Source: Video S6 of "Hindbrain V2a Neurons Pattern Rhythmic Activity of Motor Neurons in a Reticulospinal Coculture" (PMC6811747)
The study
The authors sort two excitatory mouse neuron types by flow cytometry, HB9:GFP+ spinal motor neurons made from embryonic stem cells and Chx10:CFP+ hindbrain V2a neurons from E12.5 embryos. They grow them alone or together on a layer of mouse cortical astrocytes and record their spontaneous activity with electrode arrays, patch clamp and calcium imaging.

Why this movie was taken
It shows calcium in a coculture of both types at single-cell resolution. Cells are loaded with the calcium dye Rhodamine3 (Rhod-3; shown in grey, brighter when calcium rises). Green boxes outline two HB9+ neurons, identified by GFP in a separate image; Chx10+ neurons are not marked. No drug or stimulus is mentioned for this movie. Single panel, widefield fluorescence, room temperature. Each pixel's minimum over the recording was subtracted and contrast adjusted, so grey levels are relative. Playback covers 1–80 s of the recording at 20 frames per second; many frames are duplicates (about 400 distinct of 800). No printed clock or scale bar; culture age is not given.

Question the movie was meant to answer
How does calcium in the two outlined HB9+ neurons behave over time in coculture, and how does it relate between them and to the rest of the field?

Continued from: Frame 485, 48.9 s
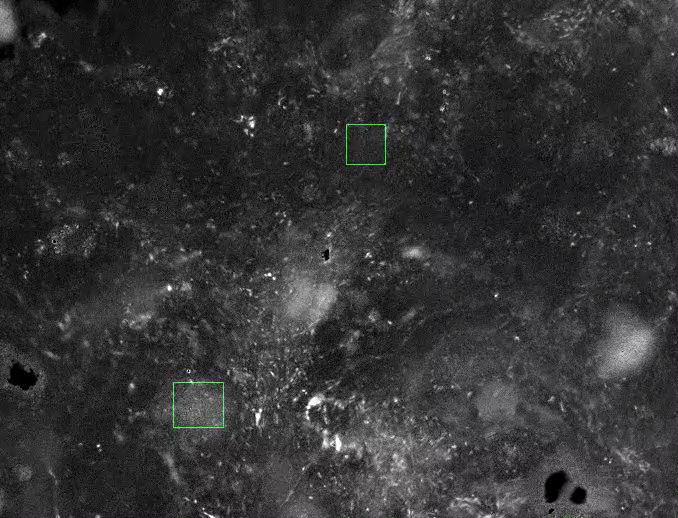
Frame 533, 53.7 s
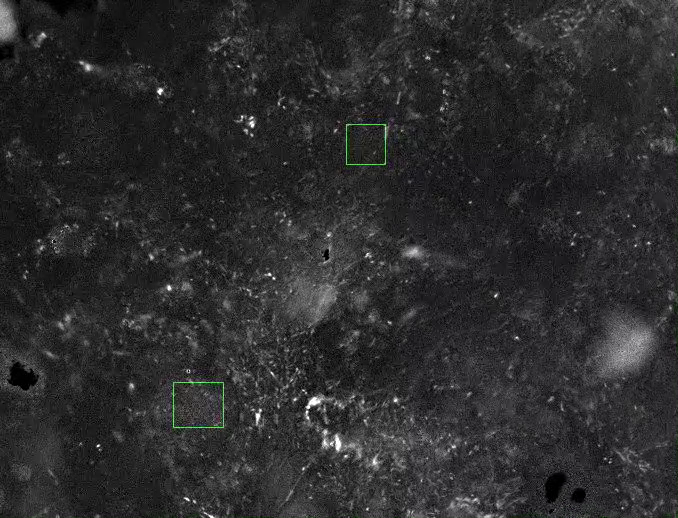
The network burst is over, but both HB9+ neurons keep firing sparsely, and not together. The lower neuron drifts down between small steps at 49.1, about 50.2, 52 and 52.9 s, each decaying over a second or so, and is at its weakest since the burst by 53.7 s. The upper neuron takes its own small steps at about 49.7, 50.7 and 51.7 s, rising in one frame and then sagging, at moments when the lower neuron is falling. Taken together, its steps brighten a rounded patch of cell-body size in and around its box while the rest of the field stays dark, so they are probably its own spikes. A passing neurite alone would not give that shape.

Neither neuron's steps recruit the mesh, which fades throughout, as does the process below the lower soma. Synapses and excitability may be recovering before another burst, though neither is tested here.

Among the probable astrocytes, the rounded body above the mesh, the patch beside the intensely bright bodies and a rounded cell further across fade gradually over about 5 s, consistent with store refilling and calcium extrusion. The broad far-side cell dims only slightly. Meanwhile, a small process in the far upper corner brightens from about 50 s, and the mid-field spindle's signal extends along a tapering tail. These separate onsets, without a network burst, again suggest local store release.

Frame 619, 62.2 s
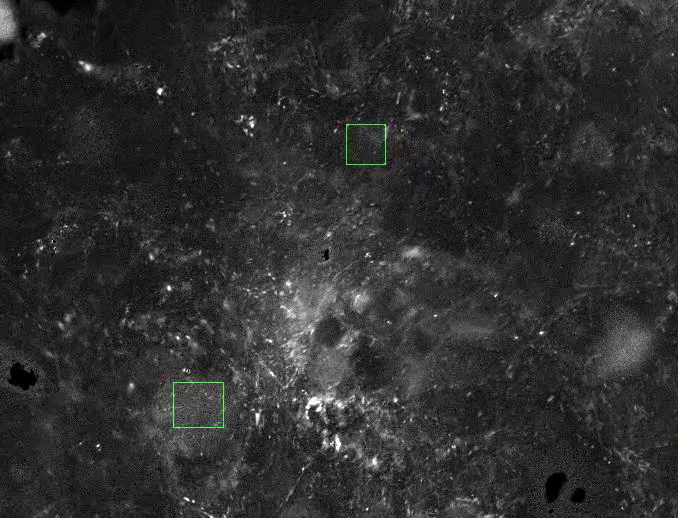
Probable astrocytes in mid-field are starting a new local wave, the clearest since the last burst. From about 55–56.5 s, several rounded and broad bodies brighten around dark rounded gaps. An elongated, hazy band further toward the far side follows by about 59–61 s, while the grainy strip on the side toward the lower HB9+ neuron intensifies steadily. This staggered recruitment over seconds fits store release passing between cells. The dark gaps stay low, so they may be cell bodies that do not take part, perhaps neurons lying over the active glia.

The two HB9+ neurons go on firing separately. The upper one takes small steps from about 54 to 56 s, again centred on a body-sized patch in its box, and then falls silent. The lower one takes single small steps at 56.2, 58.4 and 59.8 s, each decaying over about 1–2 s, while the upper one stays quiet.

At 61.8 s both step up in the same frame, and again at 62.2 s, with the mesh and fine strands sharpening. This resembles the start of earlier network bursts: separate firing gives way to shared timing. The glial wave came first, though whether glial transmitter release helped trigger firing is untested.

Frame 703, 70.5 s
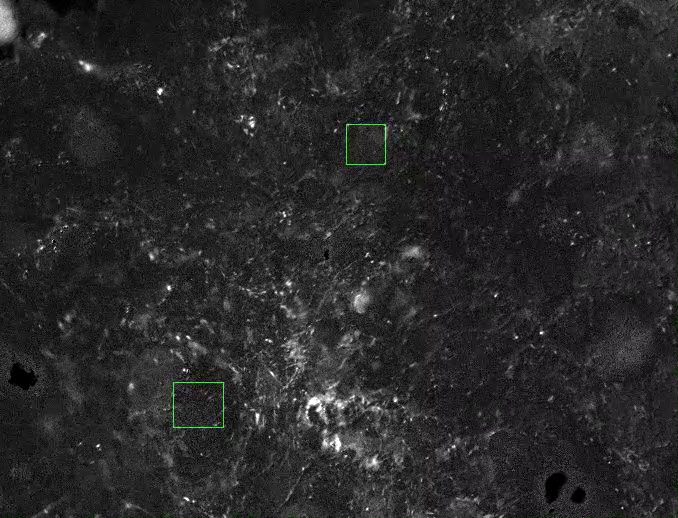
The rise that began at 61.8 s did grow into a third large network burst, which has now ended. The lower HB9+ neuron loads more slowly than before, in a series of steps that reach a peak near 64.6 s without filling the display, so its spikes were probably fewer or more spread out. It falls to a moderate glow by 66.3 s, with small extra steps at about 65.9 and 67.9 s, and is near its minimum by about 70 s. The long fibre, mid-field neurites and mesh fill with it, and the fibre is already fading by 65.0 s. Large bursts have begun near 11, 43 and 62 s, so their spacing is irregular, as expected for spontaneous recurrent excitation.

The upper HB9+ neuron climbs alongside to a peak at about 64 s and then fades, with its brightest point again at one corner. As the burst clears, it takes small steps of its own at about 68.3 and 69.7 s. Its timing supports shared input during the burst and separate firing afterwards.

The probable astrocytes around the dark gaps recover more gradually, with some glow remaining until about 69 s, and the broad far-side cell also dims late. Faint rounded haze emerges in two places, beside the lower neuron and far across the field, suggesting new slow glial activity.

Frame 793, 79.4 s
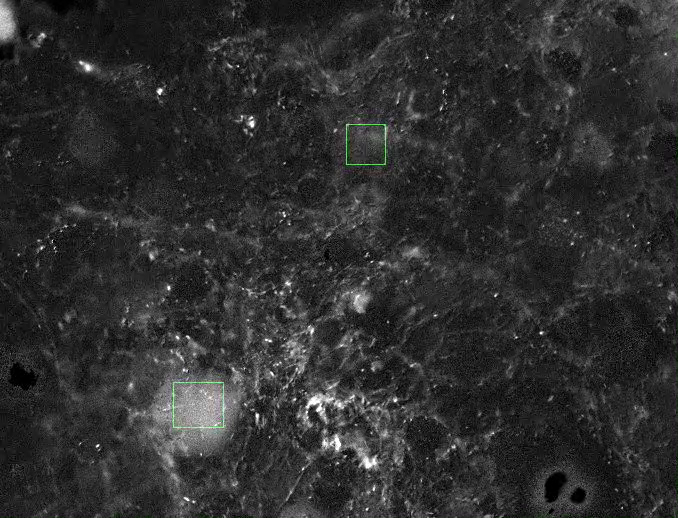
The network has started a fourth large burst after a long gap without one. The lower HB9+ neuron was nearly cleared but not silent in the gap: it takes three small steps, at about 72.1, 73.9 and 76.0 s, each decaying over a second or two, probably single spikes. The upper neuron takes its own weak steps at about 71.1 and 75.4 s, at different moments.

The burst begins at about 78 s. The upper neuron steps at 77.8 s, the lower one at 78.0 s, and both rise together at 78.2 s and after. By 79.4 s the lower soma glows well past its box, the processes below it are lit, and fine neurites have filled across the field over the same 1.4 s, again favouring shared recurrent excitation. The upper neuron's small lead could be one of its independent spikes, so it does not identify a driver. Its signal stays much weaker and is brightest at one corner.

Many rounded gaps stay dark amid the lit neurites. If they are neurons, they are silent or poorly loaded with dye.

The probable astrocytes were active during the gap: the broad far-side cell completes its fading by about 77 s, while the patch beside the lower neuron stays raised. Fast bursts and slow glial signals mostly keep separate timing.

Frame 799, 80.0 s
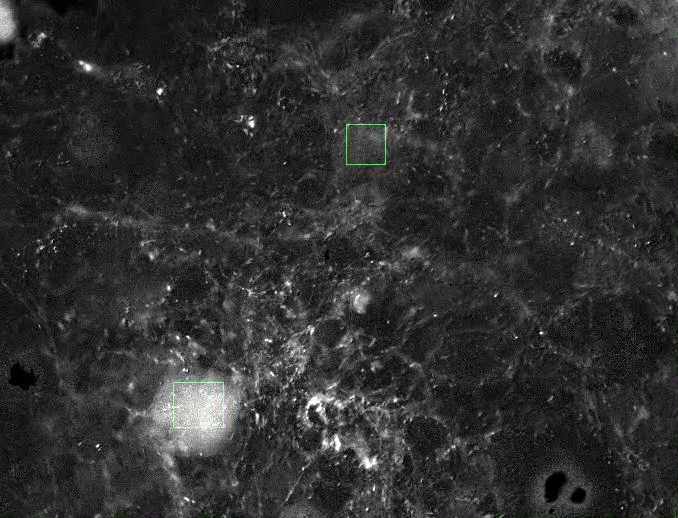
The lower HB9+ neuron is still escalating its burst as the recording ends. Its somatic calcium holds nearly level from 79.4 to 79.8 s, then jumps in one interval to 80.0 s, until parts of the soma approach saturation. A pause followed by so abrupt a step suggests that a new group of spikes has arrived, with calcium entry again outpacing clearance. This supports calling it a fourth large burst and shows that the neuron was still short of its peak at 79.4 s; the peak and recovery are not recorded.

The processes below the soma, the mesh and the mid-field neurites stay lit but brighten little, so this last step is largest in the soma. Extra spikes in this cell could explain that, without much further recruitment of the network.

The upper HB9+ neuron also edges up in the last frames, by far less than its partner. It may receive weaker input or fire fewer spikes, though poorer dye loading or a neurite across its brightest corner would also alter its signal. The probable astrocytes do not visibly change.

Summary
HB9+ motor neurons and V2a neurons on astrocytes form an excitatory network that appears to burst spontaneously, with sparse separate firing between bursts. Spikes and synaptic input probably open calcium channels, and pumps and exchangers then clear the load over seconds. Large bursts begin near 11, 43, 62 and 78 s, with a smaller network event near 24 s. In the first two, the lower HB9+ neuron loads for over a second, its soma partly or mostly saturates, and it falls to a moderate glow nearly 4 s after its first step; the third is slower and does not saturate, and the fourth is still rising at 80.0 s. Between bursts this neuron takes about 30 small, similar steps (for example 6.9–7.1, 31.5–41.4 and 56–60 s), probably single spikes or small groups. The upper HB9+ neuron rises with every burst and with the 24 s event, more weakly, and takes its own small steps at about 49.7–56 and 68–75 s. Probable astrocytes rise and fade over seconds and pass activity between neighbours (for example 3–20, 33–39 and 55–62 s), fitting store-release waves that mostly keep their own timing. In cultured astrocytes such waves have been shown to use gap junctions nearby and extracellular ATP further out (PMC5640625).

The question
The movie answers this largely. The lower neuron shows irregularly spaced large bursts on top of low-rate firing. The upper one shares the timing of all four large bursts, its onset falling within about 0.2 s of the lower neuron's, and widespread neurites fill with both. Outside bursts the two are uncoupled: the upper is flat while the lower fires at 31–42 s, and its own steps come while the lower neuron is falling or quiet. So the pair is synchronized by the network burst and otherwise fires separately. A bright neurite at one corner of the upper box adds to its burst signal, but its isolated steps fill a body-sized patch, so a responding neuron is there. Minimum subtraction and saturation prevent fair amplitude comparison, and unmarked V2a cells leave the driver unknown.

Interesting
1. The lower neuron's inter-burst steps are similar in size and decay over 1–2 s, as expected if single spikes add nearly equal calcium; a synthetic dye can scale linearly with firing in cortical neurons (PMC6664352). I am confident in the steps and less sure that each is one spike. A companion recording under AMPA receptor block also shows small isolated steps in an outlined HB9+ neuron, so some such firing may not need AMPA receptors. Patch clamp with simultaneous imaging, with and without the blocker, would test both points.

2. A probable astrocyte wave starting around 55 s precedes the 62 s burst. Glial transmitter could raise neuronal excitability, but other bursts and glial events are unpaired, so coincidence is quite possible. Longer recordings, an astrocyte-specific calcium indicator and IP3R2 knockout astrocytes would help.

3. The intensely bright body near the field's edge loses its halo gradually, from about 30 to 55 s. It may be a calcium-overloaded or dying cell losing dye; its black core is probably a subtraction artefact of constant saturation. The loss is clear, but its cause is uncertain, and bleaching or movement are alternatives. Raw intensities plus a membrane-integrity dye would distinguish them.

